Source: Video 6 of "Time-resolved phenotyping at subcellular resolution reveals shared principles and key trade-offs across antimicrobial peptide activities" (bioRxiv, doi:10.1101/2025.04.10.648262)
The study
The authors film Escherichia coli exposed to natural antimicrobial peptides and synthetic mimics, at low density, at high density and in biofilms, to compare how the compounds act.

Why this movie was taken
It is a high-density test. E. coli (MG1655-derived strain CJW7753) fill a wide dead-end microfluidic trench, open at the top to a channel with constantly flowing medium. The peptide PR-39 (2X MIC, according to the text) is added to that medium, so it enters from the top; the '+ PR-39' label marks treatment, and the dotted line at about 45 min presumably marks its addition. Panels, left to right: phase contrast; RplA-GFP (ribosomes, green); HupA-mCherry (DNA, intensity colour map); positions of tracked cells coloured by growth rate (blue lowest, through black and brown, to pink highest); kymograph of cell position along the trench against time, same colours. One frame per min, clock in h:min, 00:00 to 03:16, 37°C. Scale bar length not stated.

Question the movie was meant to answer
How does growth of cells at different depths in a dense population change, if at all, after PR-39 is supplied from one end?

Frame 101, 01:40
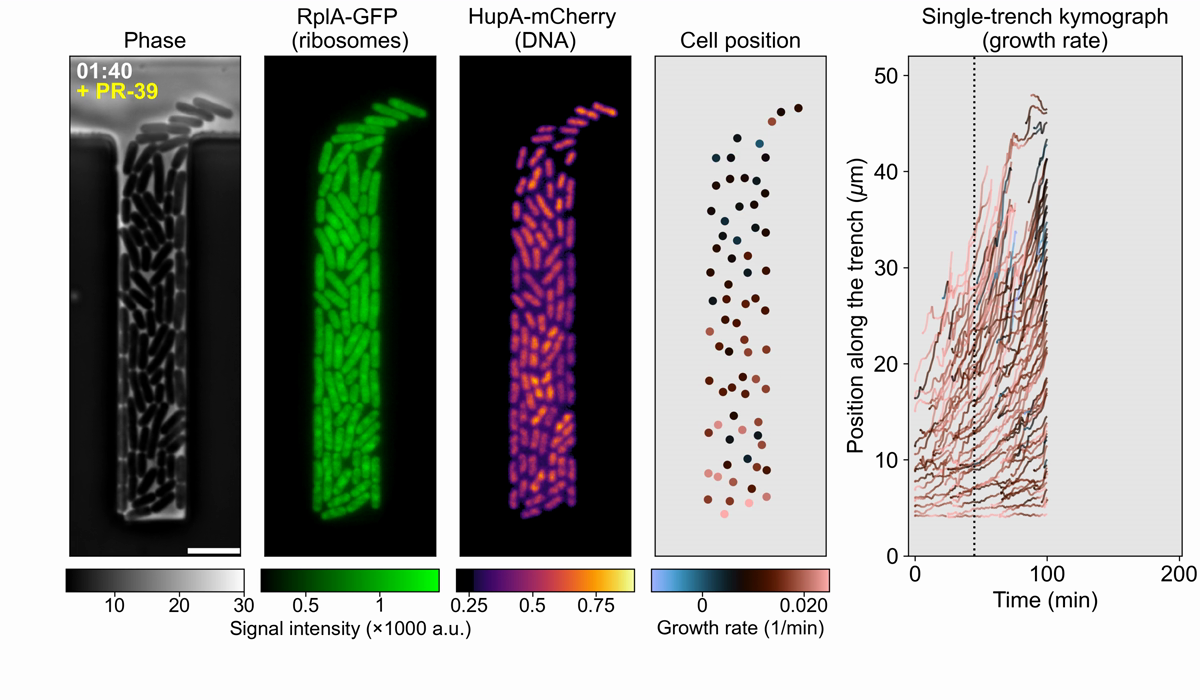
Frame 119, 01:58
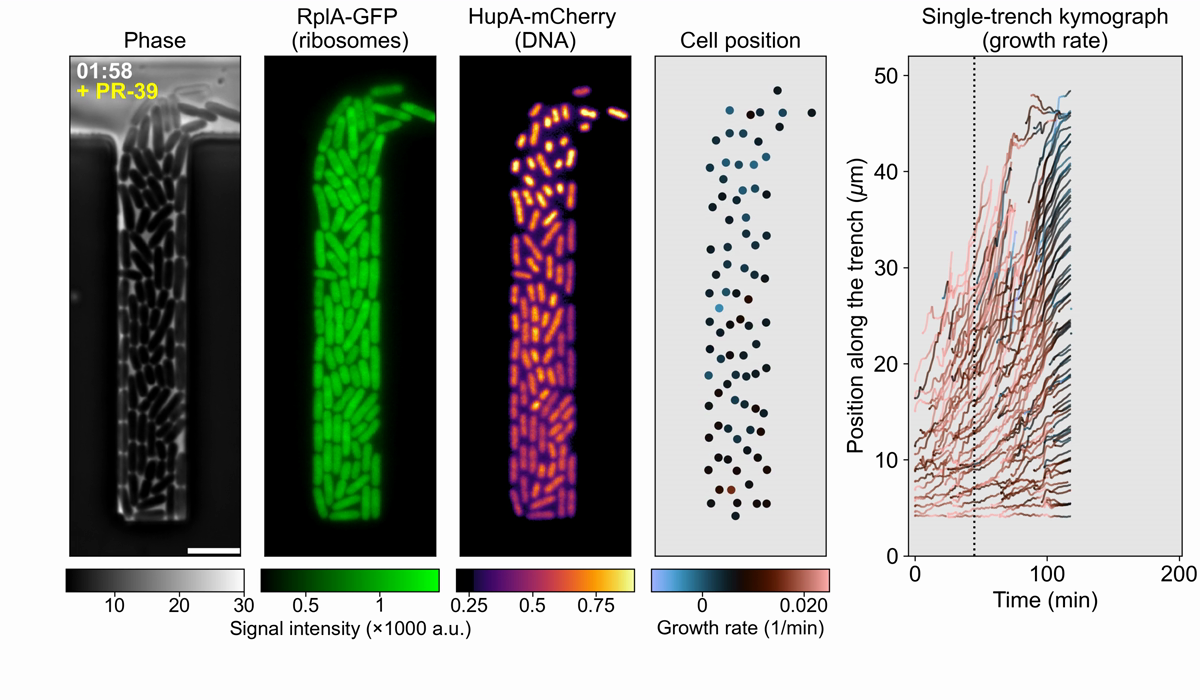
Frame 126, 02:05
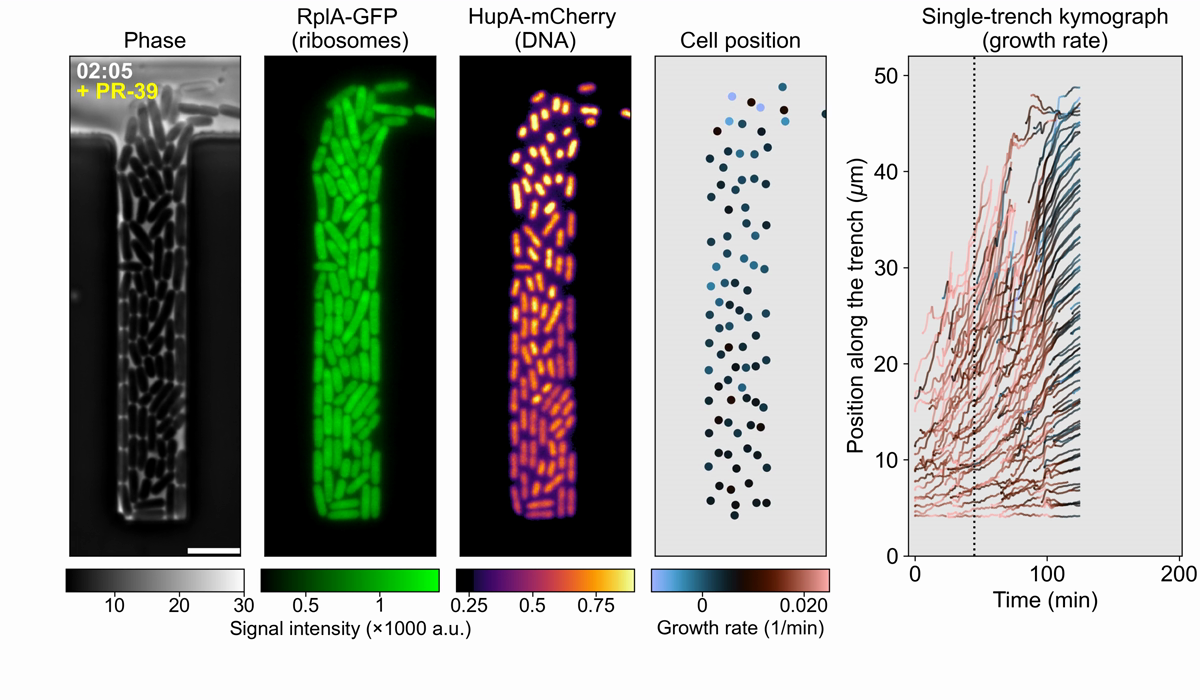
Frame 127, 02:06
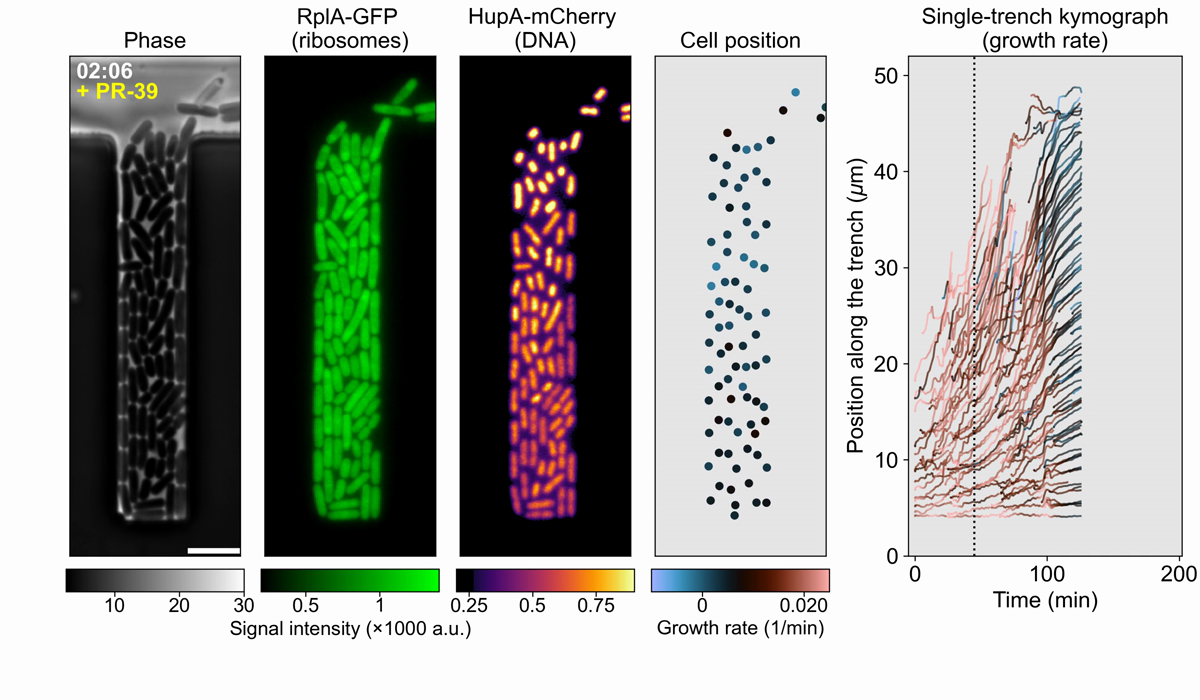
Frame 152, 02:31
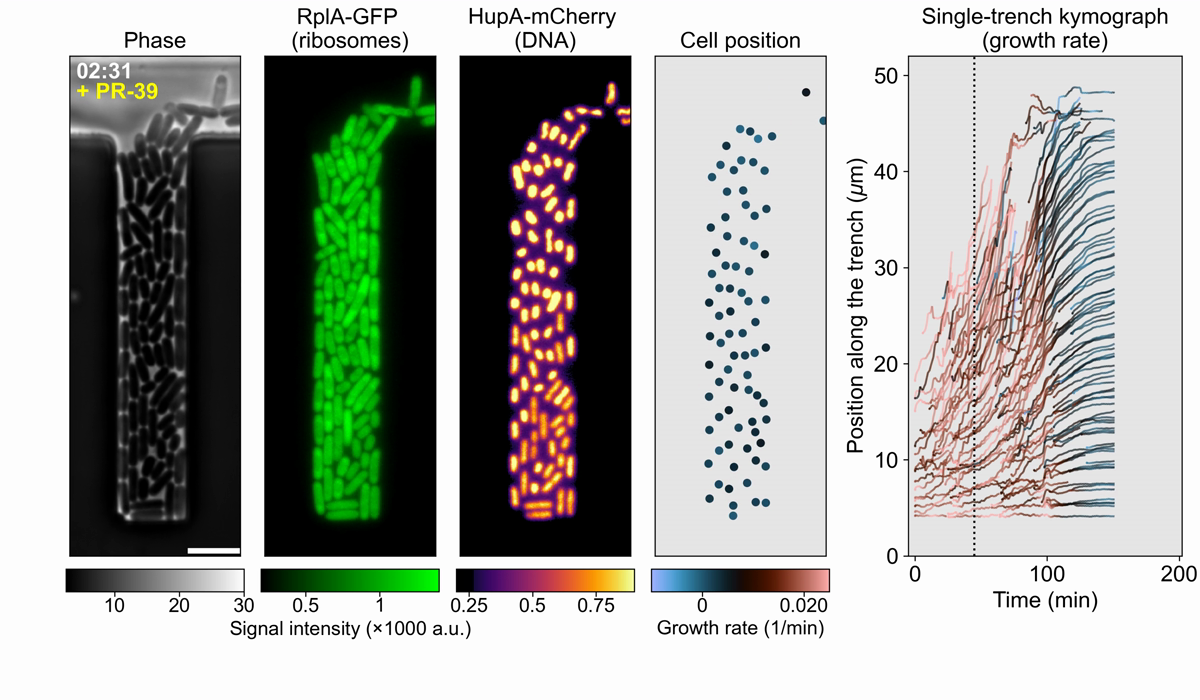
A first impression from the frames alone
The compaction front moves much more slowly than the growth-arrest front. Growth halves at about 01:35-01:41 outside and 01:50-01:53 at the closed end, a spread of 10-20 min. Compaction takes from about 01:58 near the mouth to about 02:56 at the closed end, roughly an hour. A fixed delay after arrest would give two parallel fronts, so compaction probably needs a higher accumulated dose, or near-zero rather than reduced growth. The two thresholds may reveal a peptide gradient that was not imaged.

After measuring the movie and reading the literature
DNA compaction lags growth slowing more at depth
In one filmed trench of packed bacteria given the peptide PR-39 from one end, growth slowing swept to the closed end in about 20 minutes while compaction of the cells' DNA took about 45-50 minutes, so the average delay between the two was 12-20 minutes in the outer half and 33-39 minutes in the inner half.

PR-39 slows growth and then reorganises the cell: ribosomes mix with DNA, separate again, and the nucleoid compacts. The preprint shows this in sparse cells (Fig. 3E-G) and shows a growth-arrest front in packed trenches (Fig. S8B). I found no trench analysis of the nucleoid.

What could not be tested comes first. This is one trench; no other PR-39 trench movie is listed; the peptide was not imaged and dose was not varied. Single-nucleoid scoring is unsettled: of three analyses, two show no growing lag and one does (39 nucleoids), and that one was designed after the outliers were seen.

In eight depth bands followed with the cells, the result is clear. Growth fell below 0.010/min at 95 min at the mouth and 113 min at the closed end, 0.51+-0.06 min/um. The mixing peak moved at 0.74+-0.06, re-segregation at 1.18+-0.07 and compaction at 1.29+-0.12. Nucleoid length, the test named by the first reader, gave 1.43+-0.17. Both sides of the trench agree in direction. The lag from slowing to compaction was 12-20 min in the four outer bands and 33-39 min in the four inner ones, more a step than a ramp.

Display saturation and background do not explain it. The Tac1 trench is only a weak control: its deep cells stay dim, but their A50 wanders as much as it falls in the deepest PR-39 strip. At depth the case therefore rests on rank correlation and length.

Of the reader's two causes, near-zero growth is disfavoured: growth at compaction was 0.0025-0.0044/min in outer bands and 0.0015-0.0024 in inner ones. A higher exposure requirement fits the order of the slopes, the slower re-segregation inside, and the published effect of dose on arrest. One result tells against it: the growth decline itself is not stretched with depth (slopes 0.51, 0.57, 0.55 for three thresholds), though low dose should stretch it. Depth-dependent physiology and asynchrony among inner cells remain live. I put exposure at 45%, physiology 30%, asynchrony 20%, artefact 5%.

The seen part is two fronts of different speed in one trench. The cause is not shown. It extends known steps into a dense population; repeating the band analysis in further PR-39 trenches, which the authors say are in S-BIAD1823, and imaging labelled PR-39 would decide.

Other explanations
(a) Depth-dependent physiology, such as nutrient, oxygen or energy supply, slows compaction in the inner half (about 30%). For: inner bands alone are slow while growth decline is not stretched; a left/right difference exists. Against: pre-arrest growth is similar at all depths (0.014-0.019/min). Supply was not measured.
(b) Asynchrony: inner cells compact at scattered times, so band averages broaden and shift (about 20% as the main cause). For: visible scatter; per-nucleoid duration does not rise significantly with depth (0.33+-0.25, p=0.19); 2 of 3 single-nucleoid analyses show no lag trend. Against: the third (n=39) does.
(c) Display or segmentation artefact (about 5%). Against: rank correlation, length and background checks agree. For: A50 also fluctuates in deep unarrested Tac1 cells.
(d) One program with a fixed delay: rejected for band averages (p=0.0006), not settled for single cells.
(e) Fixed residual-growth threshold or fixed amount of growth after slowing: disfavoured; log-growth from slowing to compaction is 0.09-0.12 in outer and 0.15-0.17 in inner bands.

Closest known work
Only the source preprint (10.1101/2025.04.10.648262) was opened. Same: peptide, strain, order of events in sparse cells, and the trench arrest front. New here: the late nucleoid steps spread more slowly with depth than the growth front, in 1 trench. Seen only as search abstracts, not opened: PMC4488752 (rifampicin and chloramphenicol alter the E. coli nucleoid over time; no dense population or front); PMC12187137 (polysomes and nucleoid compaction in growing E. coli; no peptide); PMC6298785 (LL37 absorption protects others in dense E. coli; no nucleoid front, different peptide); PMC6338858 (LL-37 rigidifies the E. coli cytoplasm; single cells).

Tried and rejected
Half-maximum nucleoid segmentation merged neighbours. First nucleoid tracker: 57 of 100 tracked, 42 contracting, 0.38 min/um, against the claim; I judged it unreliable because splits and merges set the minimum. Logistic fits: 51 of 66, lag slope 0.10+-0.23, against the claim. Robust half-crossing: n=39, for the claim, but chosen afterwards. Growth <0.0025 is noise-limited: slope 0.27+-0.16 with 16 bands, 0.05+-0.26 in the left half. Tissue-strain growth was too noisy (0.66+-0.19 to 1.62+-0.64, rising with the fraction completed); taken at face value its late part is as slow as compaction, which would weaken the contrast. Tac1 A50 control was not clean.

